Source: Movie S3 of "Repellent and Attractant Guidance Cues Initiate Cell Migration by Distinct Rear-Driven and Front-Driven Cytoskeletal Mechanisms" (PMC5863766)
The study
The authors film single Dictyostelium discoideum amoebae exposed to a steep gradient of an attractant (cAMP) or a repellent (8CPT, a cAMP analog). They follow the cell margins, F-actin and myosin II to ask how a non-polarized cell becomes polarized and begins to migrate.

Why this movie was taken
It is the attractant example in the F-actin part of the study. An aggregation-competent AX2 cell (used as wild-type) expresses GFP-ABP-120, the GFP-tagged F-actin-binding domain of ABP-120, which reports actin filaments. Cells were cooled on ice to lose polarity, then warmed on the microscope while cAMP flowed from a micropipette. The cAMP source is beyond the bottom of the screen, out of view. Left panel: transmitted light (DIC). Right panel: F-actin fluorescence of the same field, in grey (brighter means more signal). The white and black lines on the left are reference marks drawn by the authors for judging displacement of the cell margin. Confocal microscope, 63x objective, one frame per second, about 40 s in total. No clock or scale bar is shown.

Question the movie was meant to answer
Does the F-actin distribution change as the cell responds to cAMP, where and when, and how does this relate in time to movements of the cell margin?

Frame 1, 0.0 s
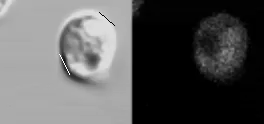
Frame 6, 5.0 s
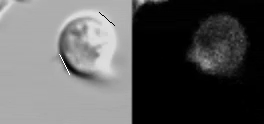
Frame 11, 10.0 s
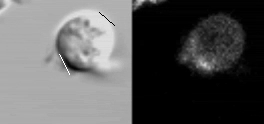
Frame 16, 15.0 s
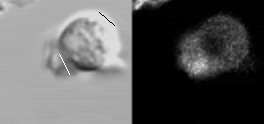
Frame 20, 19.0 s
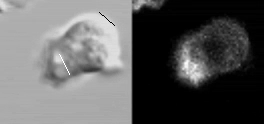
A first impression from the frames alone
F-actin-rich front forms about 15 s before sustained rear withdrawal. Frames: GFP-ABP-120 shifts to the source-side half by 1-2 s and a small pseudopod appears at about 3 s. The far margin moves slightly, returns to its start, and withdraws steadily only from about 18-20 s. The flank next to it even moves outward until about 15 s, and neither site shows enrichment. Established: Arp2/3-driven actin pushes fronts and myosin II contracts rears. Inference: for this attractant, polarity is started at the front, and the rear follows by contraction, passive pull or adhesion release. The lag is far longer than the frame interval, so it is robust in this cell.

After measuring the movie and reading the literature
Front pushes out well before rear lets go
In this amoeba actin gathers and a protrusion grows on the side facing the attractant roughly 9 to 15 seconds before the opposite side steadily pulls in, which is the source paper's own headline result.

What cannot be tested here comes first: this movie has no myosin signal, no perturbation and no adhesion readout, so it shows an order of events, not a cause.

An amoeba that starts to crawl could push its front first, pull its rear first, or do both. The first reader saw front first, with the rear about 15 s later. The pixels agree on the order, in 2 of 2 attractant cells filmed, with a softer number.

F-actin is slightly rear-weighted in the first frame (front/back 0.86), balanced at 1 s, front-weighted from 2 s and about 2.1 by 22 s. A pseudopod appears on the cAMP side at 3-4 s. The far margin at the black mark holds within 0.25 px in DIC until 18 s and then retreats; its fluorescence onset is 16.75 s, but the margin just above it goes at about 13 s, and the flank only at 19 s. The lag is 9-15 s depending on where the rear is read.

Some measurements pull the other way. The far rim brightens modestly between 4 and 17 s, from about 42 to 49-55 grey levels, and falls back; its share of the rim signal does not rise. Rear and flank dip inward before 10 s, though they recover. The rear half then swells by about 27% while the DIC image of the body loses fine texture, so spreading or a change of focus accompanies the delay. Neither explains margins that move at different times in different senses.

In mmc2 the front is advancing from the start and the rear leaves at 19.5 s. In both repellent movies the rear goes first: in mmc5 at 14.5 s against 28 s, in mmc3 at about 8-10 s against about 38 s.

On the rear's mechanism the reader stayed open. The paper narrows it: myosin II becomes rear-biased about 33 s after the break, usually after the rear has moved, and cells lacking myosin motor contractility still start front-first. The authors suspect another contractility.

As a discovery this scores low. It is the paper's title result and this movie's legend, the same cell is Figure 3A, and the population result is 21 of 24 front first, 3 together, none rear first. The rule is not absolute: 2 of 28 turning cells went rear first.

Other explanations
1. The lag is partly spreading or flattening into the optical section. For: area flat to 8 s, then from about 2,940 to 4,780 px by 27 s, integrated signal about doubles, and the rear half itself swells at 10-15 s. Against: the rear withdraws from 13-18 s, before area plateaus at 27 s. Contributor about 50%; unlikely to change the order.

2. Drift or refocus makes the order. For: fine DIC texture in the body falls from about 14 to 10 between 7 and 19 s, so height or focus did change. The neighbour's fluorescence rises from 38 to 92 by 9 s, but that cell is entering the frame, so it does not decide. Against: margins move at different times and senses, and the far margin is steady in DIC to 18 s. As sole cause under 5%; it may explain the early fluorescence dip.

3. The early inward movement is a real simultaneous rear retraction. For: flank -3.7 px, rear -2 px by 10 s. Against: it reverses, and the paper classes unstable movements as not breaking symmetry. About 10%.

4. Rear myosin II contraction starts the movement. Not measurable here; the paper's data go against it. About 5%.

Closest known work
PMC5863766 (source paper, opened): same cell, same observation and conclusion, with population counts and most of the proposed tests (GFP-myosin II, mlcE-null cells, 8CPT under the same cooling protocol). Left as new: nothing in the main claim; only the unplotted rear-half swelling in one cell.

The source paper cites its reference 33 for F-actin polarizing before myosin II towards cAMP; I did not find or open it.

PMC7465517 (search listing only, not opened): review of symmetry breaking and pseudopod formation in amoeboid cells; I make no claim about its content on rear timing.

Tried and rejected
Repeated or spliced frames: none. Early rear dip as retraction: in fluorescence, not in DIC at the mark, and reversed. Refocus check by neighbour brightness: uninformative, the neighbour is entering; DIC texture does fall. First automatic front track in mmc2 locked to the black frame corner; a restricted tracker worked, but its front was already moving at the first frame, so the lag there has only an upper-limit start. The mmc3 front tracker was noisy and not used. The 225-255 deg front trace after 30 s is unreliable. Literature searches returned mainly the source paper.

